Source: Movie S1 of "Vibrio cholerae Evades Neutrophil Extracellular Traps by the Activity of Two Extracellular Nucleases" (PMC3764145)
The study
The authors examine how neutrophils and the cholera bacterium Vibrio cholerae affect each other, including neutrophil extracellular traps (NETs: released chromatin carrying antimicrobial proteins) and the role of two secreted bacterial nucleases, Dns and Xds. They use mice and neutrophils isolated from human blood.

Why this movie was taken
It follows live human neutrophils in a dish with wild-type V. cholerae, added at about 4 bacteria per neutrophil; a companion movie uses a mutant lacking both nucleases. Green is Sytox green, a DNA dye that cannot cross intact membranes, so it reports extracellular DNA or DNA in cells whose membrane is no longer intact. The grey image appears to be transmitted light (not stated). No fluorescent label on the bacteria is mentioned for this experiment. Single panel, 40× objective, one image every 5 min; the clock at upper left (h:min) runs from 00:00 to 08:05. No scale bar is given.

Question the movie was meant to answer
Does Sytox green signal change over time in neutrophils kept with wild-type V. cholerae, and if so when, where and how?

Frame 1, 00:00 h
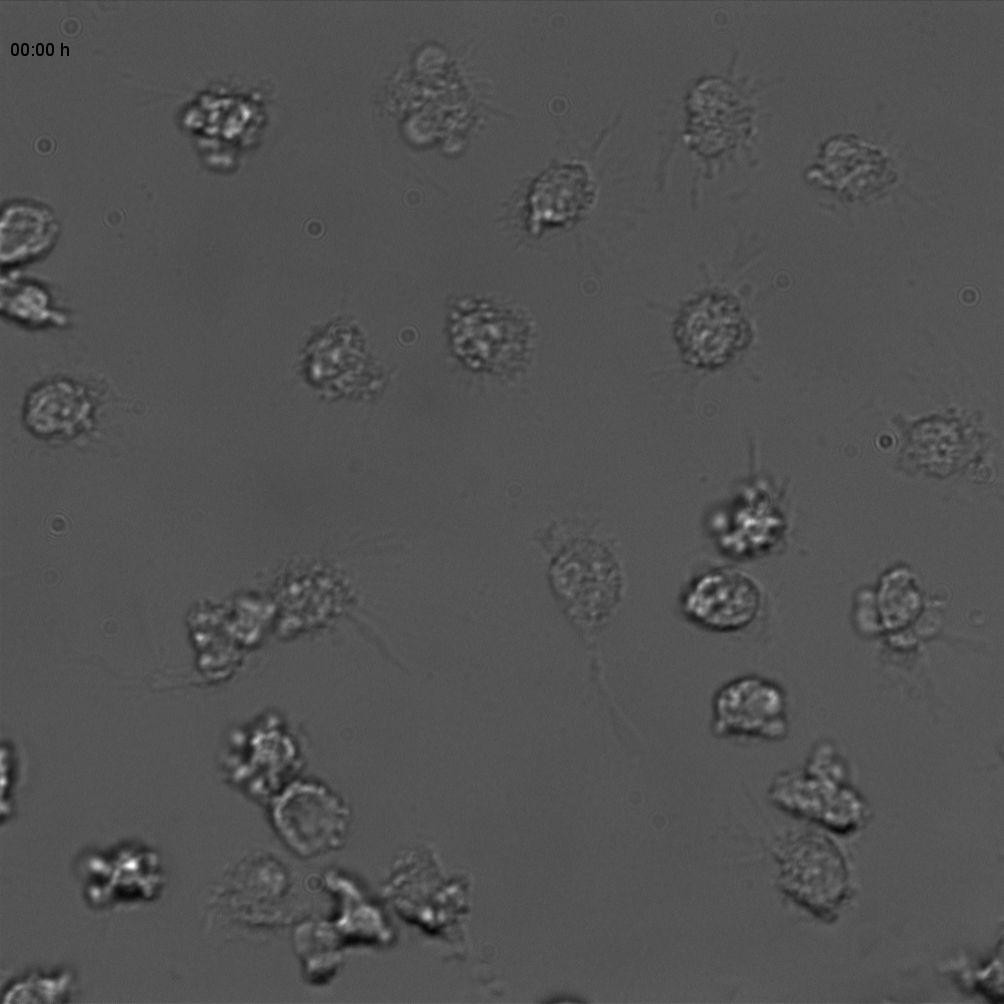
Human neutrophils are short-lived blood phagocytes that crawl to microbes, engulf them, and kill them with granule proteases, antimicrobial peptides and oxidants. Work elsewhere shows that strong stimulation can also drive NET release: the lobed nucleus loses its shape, chromatin decondenses and mixes with granule proteins, and the membrane ruptures, usually over hours. *V. cholerae* may provoke this response, but its secreted nucleases Dns and Xds could digest the DNA scaffold. Sytox green therefore reports a balance: DNA becoming exposed as membranes fail, minus DNA being degraded. On its own it cannot separate NETosis from necrosis or late apoptosis.

At time zero the neutrophils exclude the dye, with no detectable Sytox signal in or between them, so their membranes are largely intact and little DNA lies free. They have already settled and are in mixed states of adhesion. Many are flattened and granular, anchored by fine filopodia or retraction fibres, and one near the centre trails a long tail, suggesting recent crawling. Others are compact, refractile and knobbly, probably less spread or contracting, though blebbing from early stress is possible. Individual bacteria cannot be identified with confidence, so contact and phagocytosis cannot be judged yet. This dark baseline makes any later signal interpretable as newly accessible DNA.

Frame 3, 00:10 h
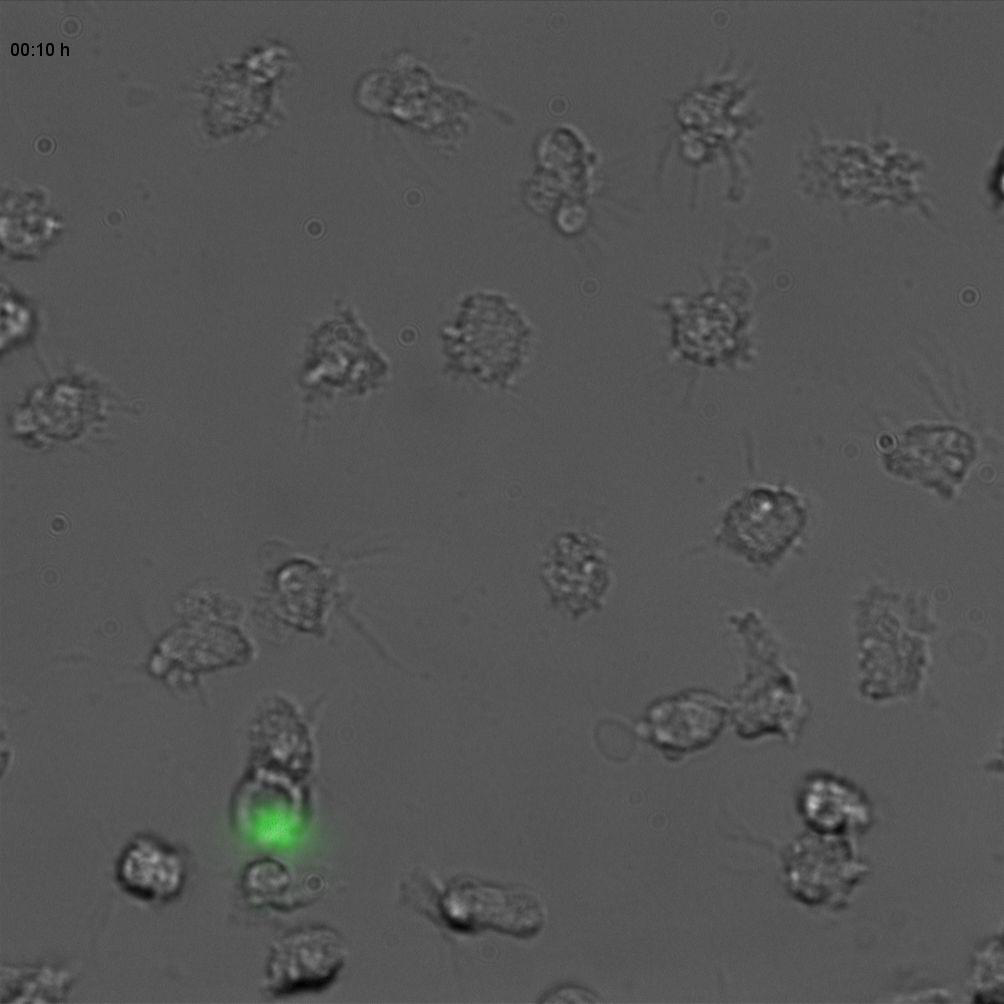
One neutrophil has lost its membrane barrier within 5 minutes: a rounded, smooth-rimmed cell that excluded Sytox at time zero now has brightly stained DNA. The stain is compact and inside the cell at 00:05, then broader and hazier at 00:10, reaching slightly past its margin. That may be chromatin loosening or beginning to escape, but the cell is tall and round, so out-of-focus glow could contribute. Classical NETosis elsewhere usually takes hours, so this cell was probably already damaged or dying; rapid NET release is possible but unproven. The stained cell shifts along with a neighbour that stays in contact, probably pulled or pushed by it.

The other neutrophils still exclude the dye and remodel actively. The central cell has withdrawn its long tail, and several refractile, knobbly cells have spread flat, while rounded protrusions come and go on others. This reversibility favours motility and contractility over terminal blebbing in most of them.

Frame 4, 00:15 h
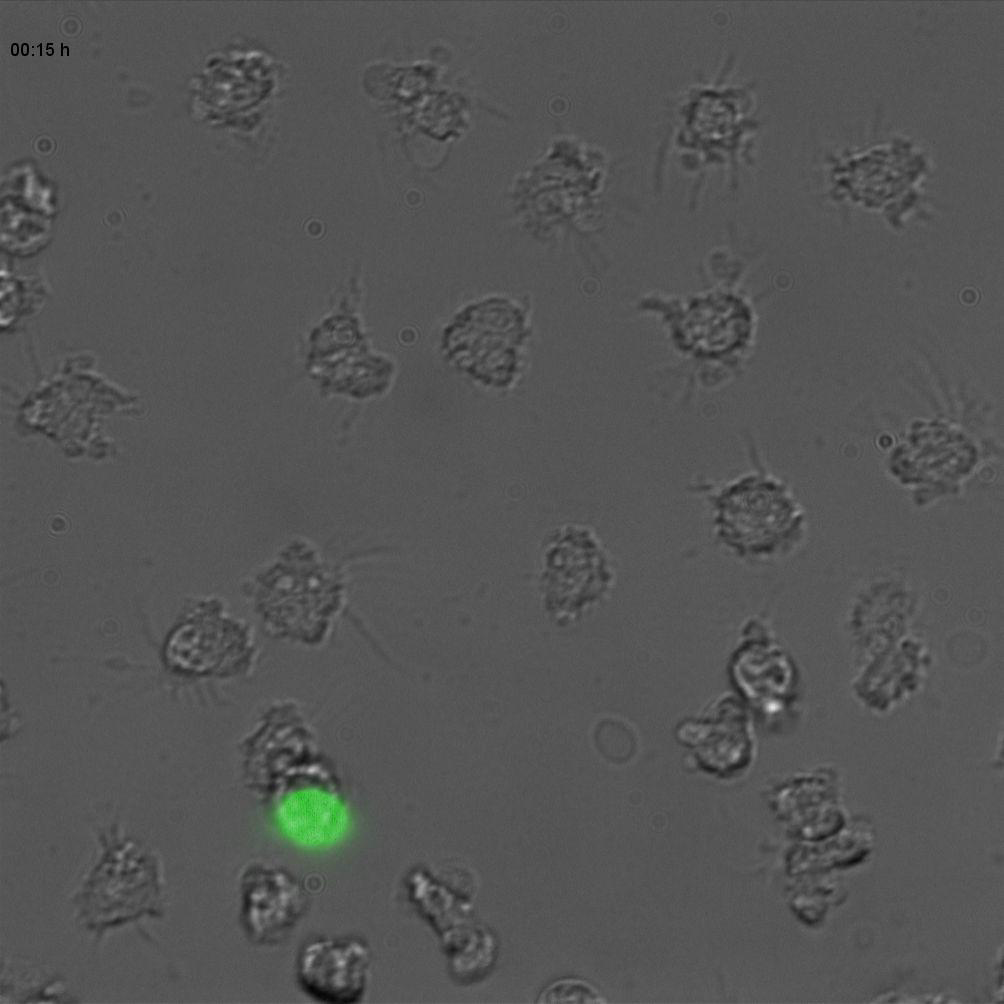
The stained neutrophil's DNA is now fully accessible to Sytox, but it is still held together. The hazy signal has become a brighter, sharply bounded oval within 5 minutes, with no strands or cloud spreading from it. That fits dye continuing to enter through a failed membrane and a nucleus that has swollen or lost its lobes, although the signal is near saturation and could hide lobes. The sharp edge weakens my earlier suggestion that chromatin was escaping; the haze at 00:10 was probably out-of-focus light. Necrosis or late apoptosis still fits as well as early NETosis. A live neighbour stays pressed against the dead cell, perhaps probing it, but no engulfment is visible.

All other neutrophils still exclude the dye and keep remodelling. The compact, refractile cell beside the stained one has spread into a flat, triangular shape, and the paired cells across the field have rearranged while staying in contact. Membrane failure therefore remains a single-cell event, not yet a population response to the bacteria.

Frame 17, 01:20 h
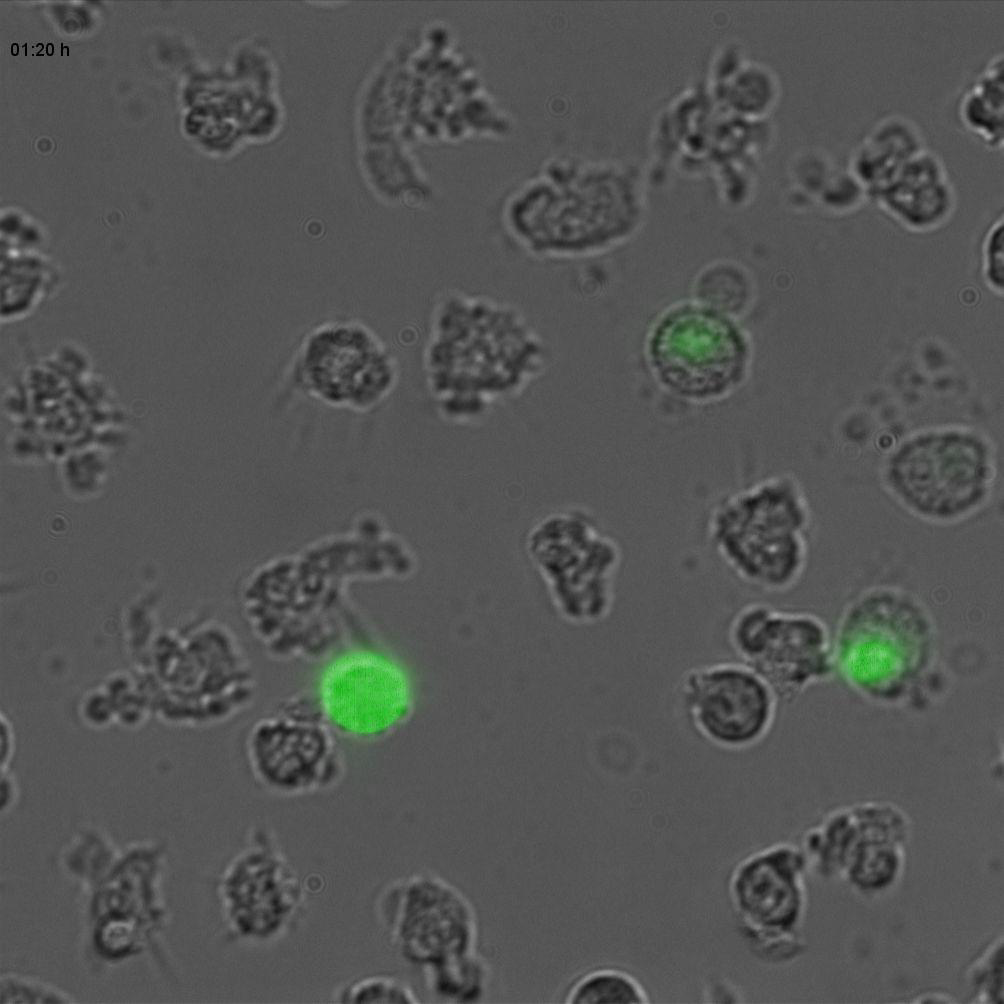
Neutrophil membranes are now failing in a second, slower wave. Three more cells take up Sytox, and in each the shape changes first: the cell loses its spikes and lobes, rounds up with a smooth outline, then stains about 0 to 10 minutes later. One, beside a cluster, is faint from about 00:55 and climbs steadily to 01:20 without a sudden jump, with DNA concentrated at one side. A second starts near 01:10, and the third is barely stained, with small fragments, probably shed blebs or torn extensions, left beside it. This order suggests cytoskeletal collapse before permeability. Early NETosis fits, as does lysis, perhaps by a secreted bacterial toxin.

The first dead cell's stained DNA has enlarged into a rounder mass, consistent with chromatin swelling, though defocus probably exaggerates it, but still releases no strands. Live neighbours stay in contact and probably dragged it early on.

Many unstained cells have lost fine filopodia and bear rounded lobes, so my earlier preference for motility over damaging blebs now looks weaker, although a focus shift may exaggerate the lobes.

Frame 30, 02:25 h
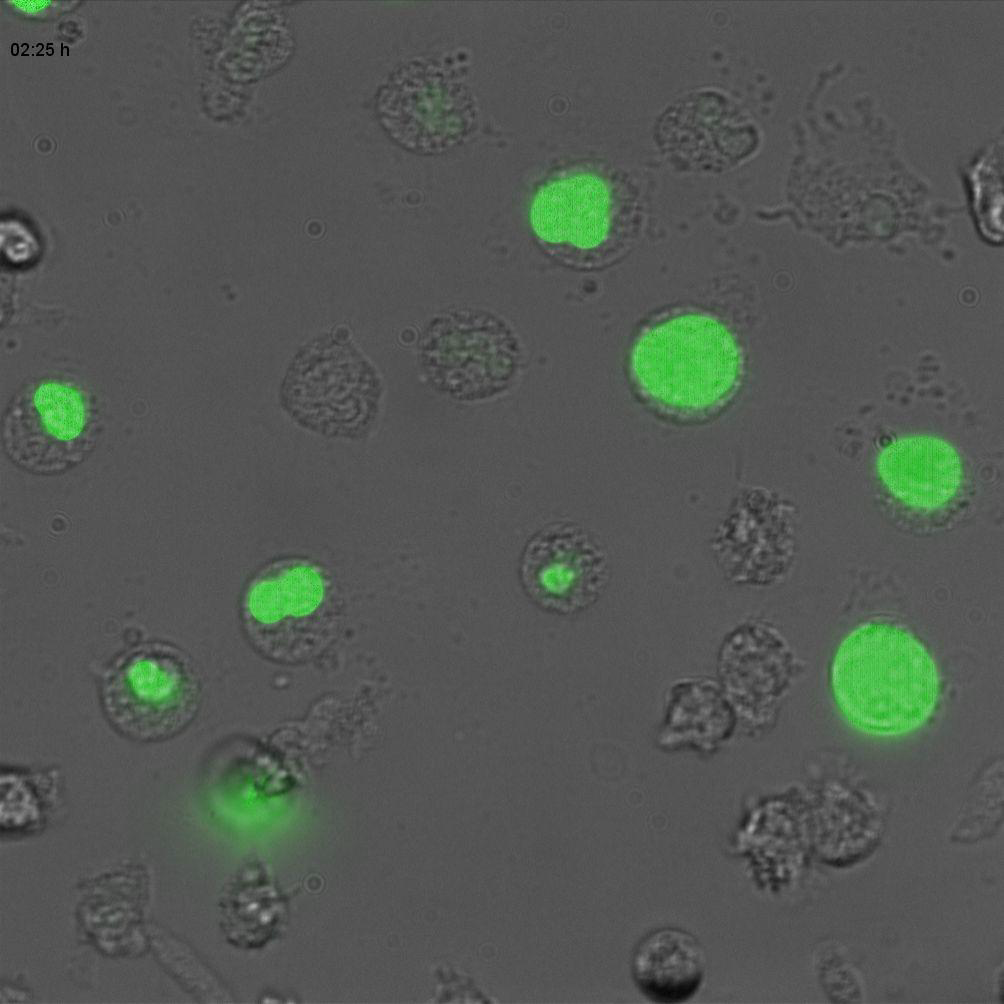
Membrane failure has spread through the population: about ten neutrophils now have clearly stained DNA, up from four, and at least two more are faint. Knobbly or elongated cells withdraw their extensions, become smooth discs, then admit Sytox. In two neighbours this takes about 15 to 30 minutes, longer than the 0 to 10 minutes I gave earlier.

The sharper focus shows separate nuclear lobes staining first; they then brighten, swell and begin to merge. In the earlier-stained cells the chromatin is a smooth mass nearly filling the cell. Chromatin therefore expands largely after permeabilisation here. Classical NETosis elsewhere loses its lobes before rupture, so this order favours lysis, perhaps by a bacterial pore-forming toxin, though a NETosis-like route remains possible.

The first dead cell is dragged along by clinging live neighbours, then its signal blurs and dims. It has probably been lifted out of focus, but DNA dispersal or nuclease digestion could contribute. No NET strands are visible.

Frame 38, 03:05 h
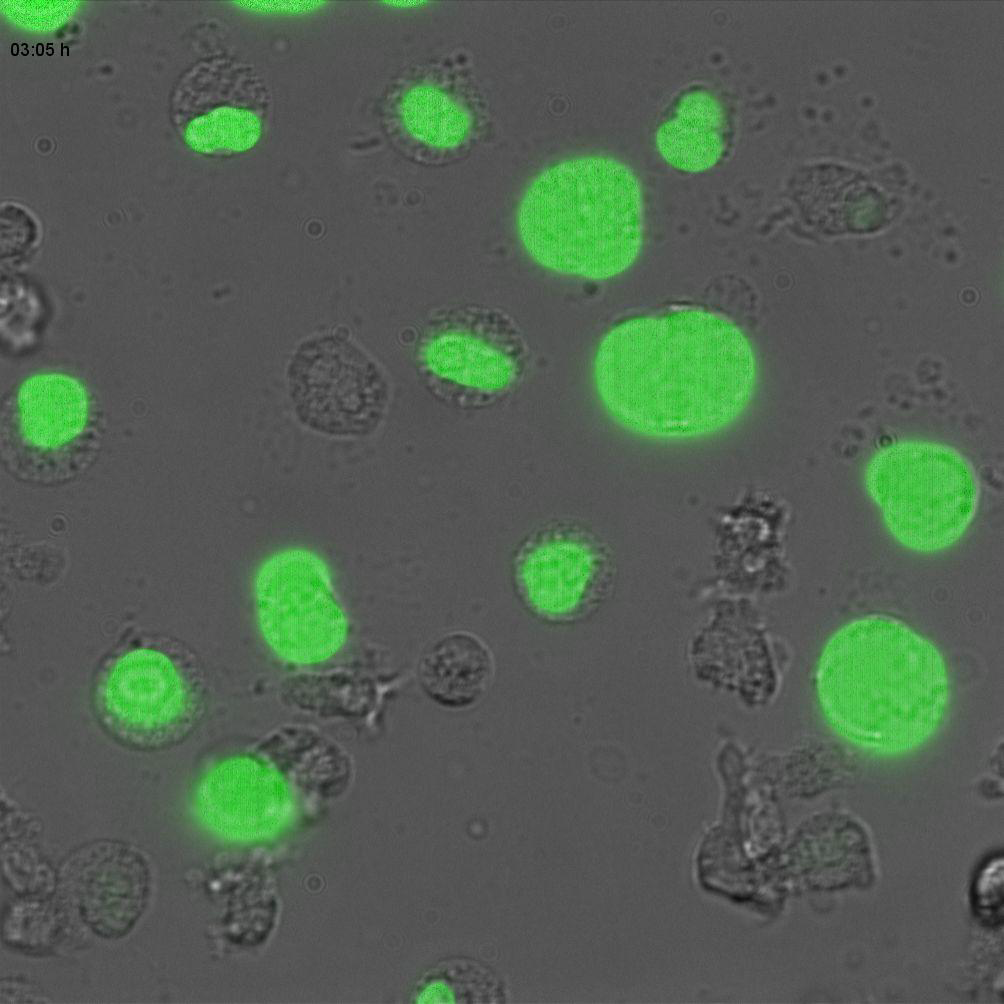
The stained neutrophils' chromatin now swells beyond the space the cell once held. In the largest, the DNA is a smooth oval wider than the whole cell was 40 minutes ago, and in two others it fills or overruns a cell outline that has faded. Plasma membranes have probably torn, letting decondensed chromatin expand outward as a compact cloud; no strands are visible.

Membrane failure also continues, with about 17 cells clearly stained, up from about ten. Separate nuclear lobes stain faintly for roughly 5 to 25 minutes, then brighten within about 10 to 15 and swell together, suggesting a small leak before dye entry or chromatin loosening accelerates. Lysis and a NETosis-like route both fit.

The first dead cell is bright again by 02:35, so its dimming was mainly loss of focus, not digestion. No lasting signal loss yet reveals nuclease activity, though saturation could hide modest loss. Unstained neutrophils still crawl, cling to dead cells and appear to turn one.

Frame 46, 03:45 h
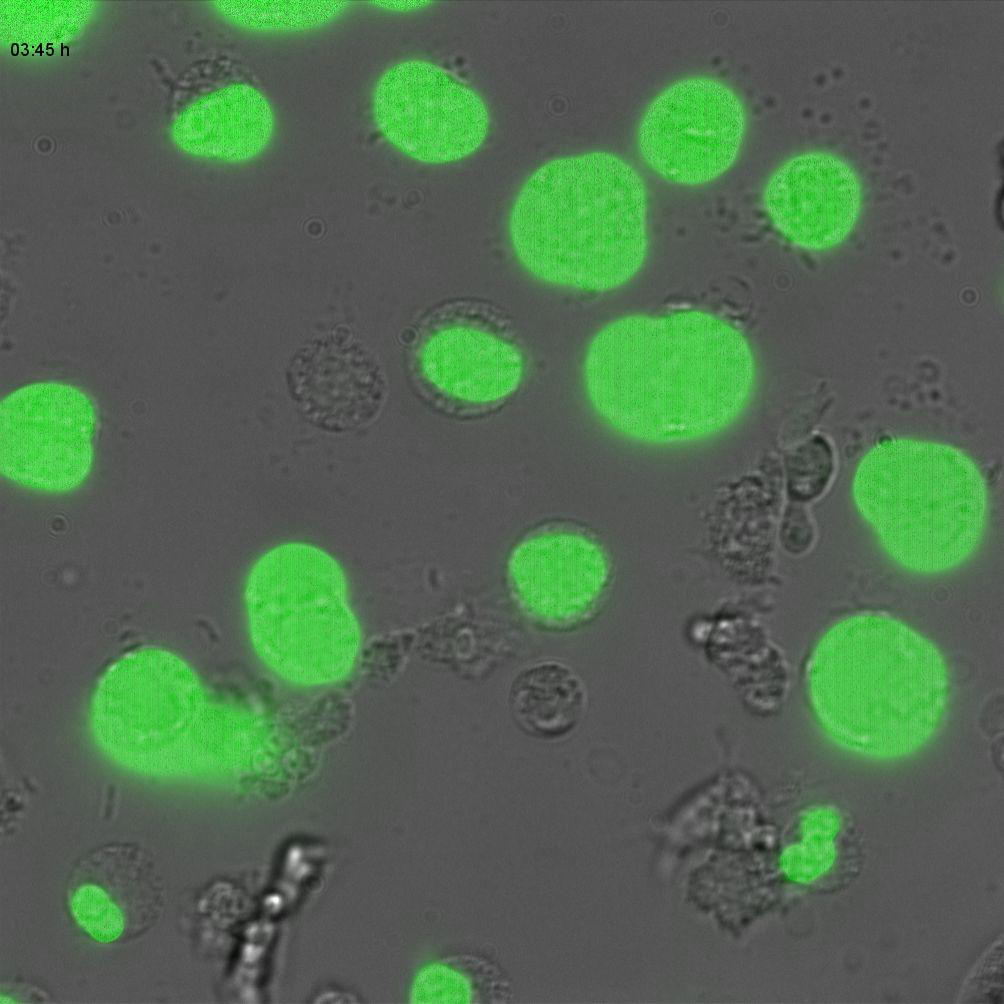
The permeabilised neutrophils are now converging on one end state, a smooth chromatin ball that fills or overruns the cell. Lobes merge in one cell by about 03:25, and several nuclei that were half the cell's width now nearly reach its outline. The largest masses grow only slightly, so expansion seems to slow once the chromatin is relaxed.

Membrane failure continues, with about 20 stained cells, up from 17. Two newly stained cells again show distinct lobes. A third, a flat cell that has held a faint trace of Sytox since about 02:25, becomes a full bright ball within five minutes, between 03:35 and 03:40. A slow leak can therefore last about 70 minutes before the membrane gives way. Its chromatin may have decondensed before the main rupture, so lysis before decondensation may not hold for every cell.

The first curved rods, almost certainly *V. cholerae*, are recognisable between the cells from about 03:15.

Unstained neutrophils crawl over one dead cell as its compact DNA becomes patchy and blurred, then a bright smear against a neighbouring dead cell by 03:45. They probably pull the soft chromatin apart. Focus contributes, and this rebound argues against nuclease digestion as the main cause of the dimming.

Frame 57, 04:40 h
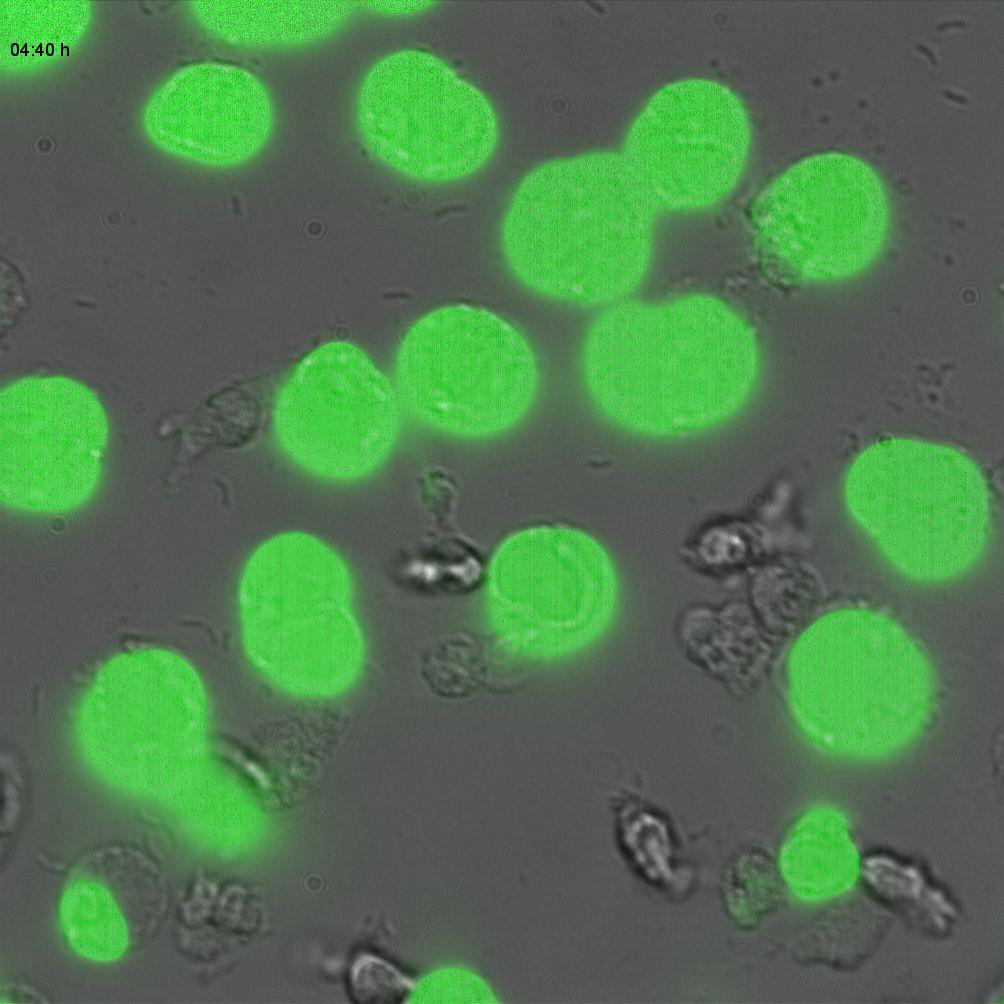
Chromatin loosening can clearly come before full membrane failure in some neutrophils. One cell beside the central group, holding at most a trace of Sytox, becomes a smooth disc, its granular interior gives way to a large, rounded internal body between 03:45 and 03:55, and it then fills with Sytox by 04:00, with no separate lobes seen. Its nucleus had probably swollen and lost its lobes before rupture, as in NETosis, where chromatin expands to the cell border within minutes and the membrane ruptures afterwards (PMC6138659). Other cells still permeabilise first, so my general preference for lysis was too strong; both routes may coexist.

Elsewhere swelling continues at different rates. Two nuclei that had a rim of cytoplasm at 03:45 now overrun their cells, and a lobed nucleus has rounded up, while the largest masses barely grow. Stained cells rise only from about 20 to 21, so new deaths have slowed.

Surviving neutrophils crawl among the dead and tug at their edges. Two carry faint Sytox signal, perhaps from adhering or swallowed DNA, or an early leak. *V. cholerae* rods now lie scattered across the field, yet no chromatin mass is losing signal, so nuclease digestion remains undetected.

